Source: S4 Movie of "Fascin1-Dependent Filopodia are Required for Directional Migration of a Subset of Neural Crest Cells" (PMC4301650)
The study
The authors made zebrafish mutants in fscn1a, which encodes Fascin1a, an actin-bundling protein linked to filopodia (thin cell protrusions). They test what it does in neural crest cells, which migrate through the embryo in streams and form, among other things, facial cartilage and peripheral neurons.

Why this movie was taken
It follows cranial neural crest migration in a living maternal/zygotic fscn1a mutant (fscn1a MZ), which has neither maternally supplied nor embryonic gene function; S3 Movie is the wild-type counterpart. The transgene Tg(sox10:rfpmb) puts a membrane-bound red fluorescent protein in sox10-expressing cells, including neural crest; it is shown here as one grey channel, bright where there is signal. Single panel, lateral view of neural crest streams 1 and 2, confocal z-stacks with a 10X objective, about 16 to 31 hours post fertilization. The methods say one stack every 25 min for 18 h, but 45 frames over about 15 h suggests nearer 20 min, so the interval is uncertain. No clock or scale bar.

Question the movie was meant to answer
How do the streams, and individual cells at their edges, move and change shape over time in a mutant embryo?

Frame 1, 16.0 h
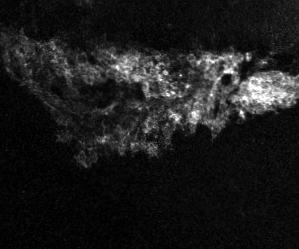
Cranial neural crest cells leave the dorsal neural tube by an epithelial-to-mesenchymal transition and travel ventrally in streams. Stream 1 passes around the eye and supplies the first (mandibular) arch and frontal head skeleton, while stream 2 descends just anterior to the ear toward the second (hyoid) arch. Actin-driven protrusions give the cells traction and help them sense guidance cues and neighbours. Fascin1a cross-links parallel actin filaments into the stiff bundles that support filopodia, so this mutant, lacking both maternal and embryonic function, tests how far migration depends on those bundles.

At 16 h, migration is already under way: stream 1 cells form a broad sheet from the dorsal side down past a dark, weakly labelled area that may be part of the developing eye, with anterior to the left. The compact, very bright oval behind them is probably stream 2, since its membranes make a mesh of packed cells. A narrow dark cleft separates the streams dorsally, but cells still join them further down. Stream 1 cells at the ventral edge next to stream 2 extend tapered protrusions, one ending in a fine tip, so losing Fascin1a has not abolished protrusion. Individual filopodia are probably unresolved at 10X, and one frame cannot show whether these tips advance or retract.

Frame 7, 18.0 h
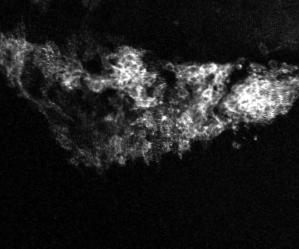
Mutant streams 1 and 2 are separating dorsally while their trailing cells keep moving ventrally. The dark cleft between them widens from about 17.4 h and reaches halfway down by 18.0 h, although the streams remain joined ventrally. In frogs and mice, inhibitory cues flanking the streams are needed to form them properly (PMC6497294), and similar cues may act here. A second, weakly labelled gap opens within stream 1 from about 17 h, between its dorsal cluster and its posterior cells, probably as cells vacate the tissue or part around unlabelled cells.

The notched ventral front of posterior stream 1 fills in and advances by about two to three times the ventral shift of stream 2's lower edge, whereas the foremost stream 1 cells gain little ground. Posterior stream 1 cells close the holes among them, and their tapered tips persist to about 16.7 h before giving way to a smoother edge by 17.4 h. Protrusion is therefore dynamic without Fascin1a. Along the anterior margin of the sheet, cells form thin, elongated strands. A few rounded, isolated bodies below stream 2 may be detached or dying cells.

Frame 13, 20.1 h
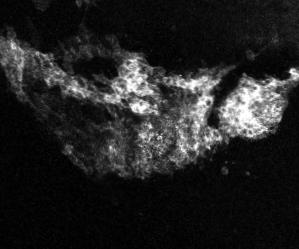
Stream 2 and the boundary in front of it are reorganising, while ventral advance of the front has slowed. Stream 2 cells pack into a rounder mass, and the dark cleft in front of it deepens and opens ventrally from 18.4 h, though posterior stream 1 cells still touch its lower anterior side. These stream 1 cells form a denser column along the cleft, probably as trailing crest joins it. From 18.4 h they send a thin strand dorsally across the cleft that later broadens, probably stretched trailing cells. By 19.4 h a tail projects from stream 2's dorsal posterior corner.

Inside stream 1, cells span the dorsal gap by 20.1 h, leaving a weakly labelled pocket beneath, so that opening was not a lasting split. Anterior stream 1 cells meanwhile form a more continuous band along the dorsal side of the weakly labelled area, and the opening above it widens.

The posterior stream 1 front moves ventrally about as far as stream 2's lower edge, and the isolated bodies move further, so tissue growth or drift may explain much of its gain. Short tapered tips still come and go without Fascin1a.

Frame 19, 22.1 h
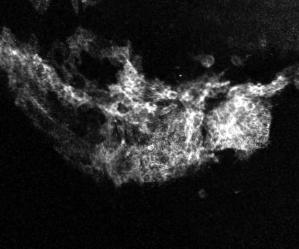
The ventral crest is settling into arch mesenchyme more than migrating. The stream 1 front shifts ventrally less than stream 2 and much less than the isolated body below, so tissue growth or drift could account for its gain. Posterior stream 1 cells still touch stream 2 along their ventral side; short tips persist at the edge.

Stream 1 is redistributing cells. Its dorsal cluster narrows to a tapered column as the opening beside it widens, and by 22.1 h thin strands cross a weakly labelled gap beneath it. Cells along the anterior margin of the sheet align into longer, clearer parallel strands, so elongation and alignment do not require Fascin1a.

Stream 2 becomes squarer, with a notched underside from 21.1 h, and the cleft before it shrinks to a slit below a small dorsal pocket. Its dorsal tail thickens into a band of elongated cells running back toward the otic region, probably trailing crest feeding the stream. The stream 1 strand across the cleft shortens. Above it, a cell seen elongated at 21.1 h is rounded by 21.5 h; whether it is dividing, dying or detached is unclear.

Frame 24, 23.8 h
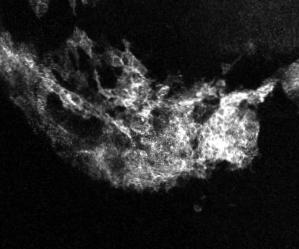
One isolated mutant cell above the boundary is migrating, which makes death unlikely for the cell that rounded up earlier. That cell, if I have followed it correctly, stretches out again by 22.8 h and moves ventrally and anteriorly to the dorsal edge of stream 1 by about 23.5 h, several times further than the surrounding tissue, like a late-leaving crest cell. Its neighbour shifts only about as far as the tissue does, so it need not be migrating; at 23.8 h a long, thin process runs from it toward more dorsal tissue, so such extensions form without Fascin1a, though this could be a trailing tether.

Stream 1 is loosening into a mesh: its dorsal cells spread around small gaps, and strands now cross the opening. By 23.5 h, anterior cells align into a thin strand reaching the arch mesenchyme.

Stream 1 meets stream 2 midway along the cleft, splitting it into two pockets. The ventral front again advances less than stream 2 and the isolated body below. From about 22.5 h a smooth, rounded structure enters view behind stream 2 and shifts anteriorly; its fine radial striations by 23.8 h suggest otic epithelium, so head growth or drift is probably still carrying everything.

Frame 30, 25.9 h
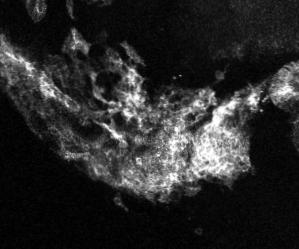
The smooth, rounded structure behind stream 2 shows clear radial striations, as expected of otic epithelium, whereas stream 2 has a cellular mesh and an irregular edge.

Stream 2 is filling its ventral side: its lower notch closes and its lower edge descends, while its dorsal posterior corner grows dimmer, perhaps as cells leave. Its dorsal tail loosens near the ear, leaving small bodies. Elongated cells cross the upper boundary pocket from about 24.9 h, narrowing it to an oblique slit, and the lower cleft fades, so the streams remain in contact.

Labelled strands and mesenchyme break up the weakly labelled area in anterior stream 1 by 25.5 h; either a gap in the crest closes or crest spreads across the eye.

At 25.5 h a stream 1 cell appears beyond the front, and by 25.9 h it is separate with a tapered process, so single mutant cells can apparently leave the edge. The isolated dorsal cell loses its long process and rounds by 25.2 h, then has a thin dorsal process again by 25.9 h, so retraction is not permanent without Fascin1a. The body below moves further than the front, so drift persists.

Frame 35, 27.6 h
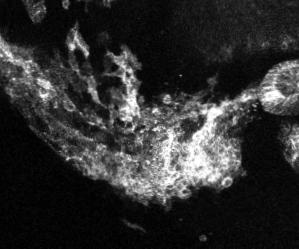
The otic vesicle now shows a lumen ringed by radially striated epithelium. Labelled tissue entering below it is probably post-otic crest.

Stream 2 is becoming a compact hyoid mass on a narrowing dorsal stalk that still reaches the ear. Bright cells at the stalk arch toward stream 1 by 27.2 h, enclosing a rounder pocket, so the boundary stays bridged. By 27.6 h two ring-like cells lie at its ventral edge; they may be rounding for division, though no daughters are seen.

Stream 1's dorsal mesh resolves into two dorsoventral columns as cells elongate and open the gaps between them. They might follow nerve branches, but nothing here labels nerves.

The isolated dorsal cell sends fine threads both dorsally and toward the crest sheet at about 26.2 to 26.6 h, rounds by 27.2 h, and extends both ways again by 27.6 h.

The cell that left the front rounds at 26.6 h, re-extends by 26.9 h, then moves ventrally and posteriorly as a thin spindle. It outpaces both the front and the drifting body below, so single mutant cells can elongate and migrate without Fascin1a.

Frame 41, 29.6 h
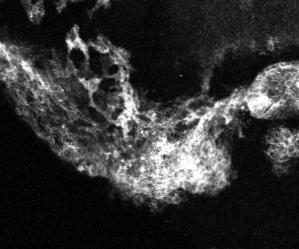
Stream 1's dorsal cells are joining into a lattice: from about 28.3 h, and clearly by 29.0 h, bridging cells with several processes link the two columns around rounded gaps. Stable contacts with unlabelled cells filling the gaps could produce this, possibly as ganglion-associated crest, though the marker cannot show fate.

The isolated dorsal cell lands on the crest sheet. It touches the dorsal edge by 27.9 h, spreads along it by 28.6 h, and its position then becomes a faint strand that lengthens toward tissue above the ear by 29.6 h. This is probably a stretched late crest cell, though other cells may have joined it.

The stream 1-2 boundary pocket breaks into small slits as elongated cells cross it from about 28.6 h. Stream 2's stalk loosens and fills out below by 29.3 h, and by 29.6 h a thin process reaches into the gap before the ear, so Fascin1a is not needed for such extensions.

The ventral front barely advances, while the ear and post-otic tissue shift anteriorly. Both ring-like cells lose that shape by 28.3 h, consistent with transient rounding, but no daughters are resolved. The lone spindle shortens and vanishes by then, through death or leaving the imaged depth.

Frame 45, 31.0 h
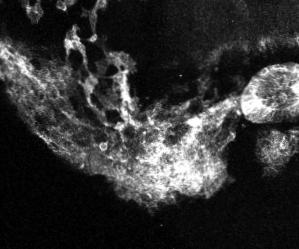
Mutant crest cells are remodelling contacts within largely settled streams. Behind stream 2, the process seen at 29.6 h extends and branches by 30.0 h. By 30.3 h, elongated cells link the stalk to the hyoid mass, and by 31.0 h one lies along this edge with a bright tip, partly enclosing a dim pocket. Long extensions and bridging therefore persist without Fascin1a.

In stream 1, the lattice loses bridges: its posterior column condenses into a straight bar by 30.3 h while its bright top withdraws ventrally, leaving a dim cap and two columns joined by thin links. A dorsal cell reaches down to the lattice by 30.0 h; the posterior column then pulls away, and the dorsal cell's tip becomes bulbous beside the anterior column. The strand above the stalk, which grew from the once isolated cell, reaches the tissue above the ear by 30.3 h but looks broken from 30.7 h, so it did not become a stable nerve-like cord here.

The ventral front gains little, while otic and post-otic tissue keep shifting anteriorly. Streams and arch mesenchyme thus form in this mutant, but subtler defects in speed, cell number or filopodia require comparison with wild type.

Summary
Cranial neural crest cells leave the dorsal neural tube and migrate ventrally, using actin-driven protrusions, to build the pharyngeal arches. In this fscn1a MZ mutant, migration is under way at 16.0 h, with stream 1 as a broad sheet and stream 2 as a bright compact mass behind it. The notched posterior front of stream 1 fills by 18.0 h while a cleft opens between the streams; they still touch ventrally at 20.1 h. From about 20 h ventral gain is modest and hard to separate from growth or drift.

Cells then mainly rearrange. Stream 2 rounds into a hyoid mass on a dorsal stalk reaching the otic vesicle, whose lumen is clear by 27.6 h. Stream 1's dorsal cluster loosens by 23.8 h, forms columns by 27.6 h, links into a lattice by 29.6 h, and thins by 31.0 h. Anterior cells align into strands, and labelled cells break up the weakly labelled area there by 25.5 h.

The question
Largely answered for the streams, only partly for single cells. The mutant streams move ventrally and form continuous arch mesenchyme (16.0, 20.1 and 31.0 h), as in the wild-type counterpart, though drift prevents a reliable speed estimate. The stream boundary opens, then is repeatedly bridged (20.1, 23.8 and 27.6 h). Edge cells extend and lose short, tapered tips. Single cells change more: one isolated cell loses a long process (25.2 h), regrows it (25.9 h), and lands on the crest sheet (27.9 h), while another leaves the front, rounds, then elongates into a spindle (25.5–27.6 h). Fascin1a is therefore not strictly required for migration, elongation or long extensions. Filopodia are unresolved at 10X, but in the paper's close-up movies at 26 hpf the mutant stream 2 edge shows roughly half as many resolvable protrusions as wild type (10–14 against about 22 per frame, depending on threshold; one embryo each, with brighter background in the mutant). The defect thus appears in thin protrusions rather than in stream formation.

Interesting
1. Dorsal stream 1 cells form columns and a lattice around unlabelled gaps (27.6–31.0 h). The wild-type embryo also forms gaps and a straight posterior bar there, so the pattern is probably normal, perhaps crest surrounding trigeminal ganglion neurons or axons. Confidence is high for the pattern and low for its cause. A neuronal reporter, glial marker and lineage tracing would test this.

2. The stream 1–2 boundary stays bridged, and its pocket breaks into slits (from about 28.6 h). In the wild-type embryo the cleft halfway down stays dark to 31 h, whereas in the mutant it fades from about 24 to 26 h. This could be individual or staging variation, cells at different depths, or weakened repulsion in the mutant. Confidence is moderate for the difference between these two embryos and low for a defect. Single-cell tracking through full stacks in several embryos, with repulsive-cue expression, would separate these.

3. The lone spindle cell outpaces the front, then vanishes by 28.3 h. Wild-type crest does this too, with several elongated cells leaving the front and longer processes there from about 25 h, so leaving is not a mutant behaviour. Only one such cell in the mutant hints at fewer, but one embryo cannot show it. Confidence is moderate that it migrated and low about its fate. Counting such cells in both genotypes, with a death reporter and deeper imaging, would show whether Fascin1a matters.

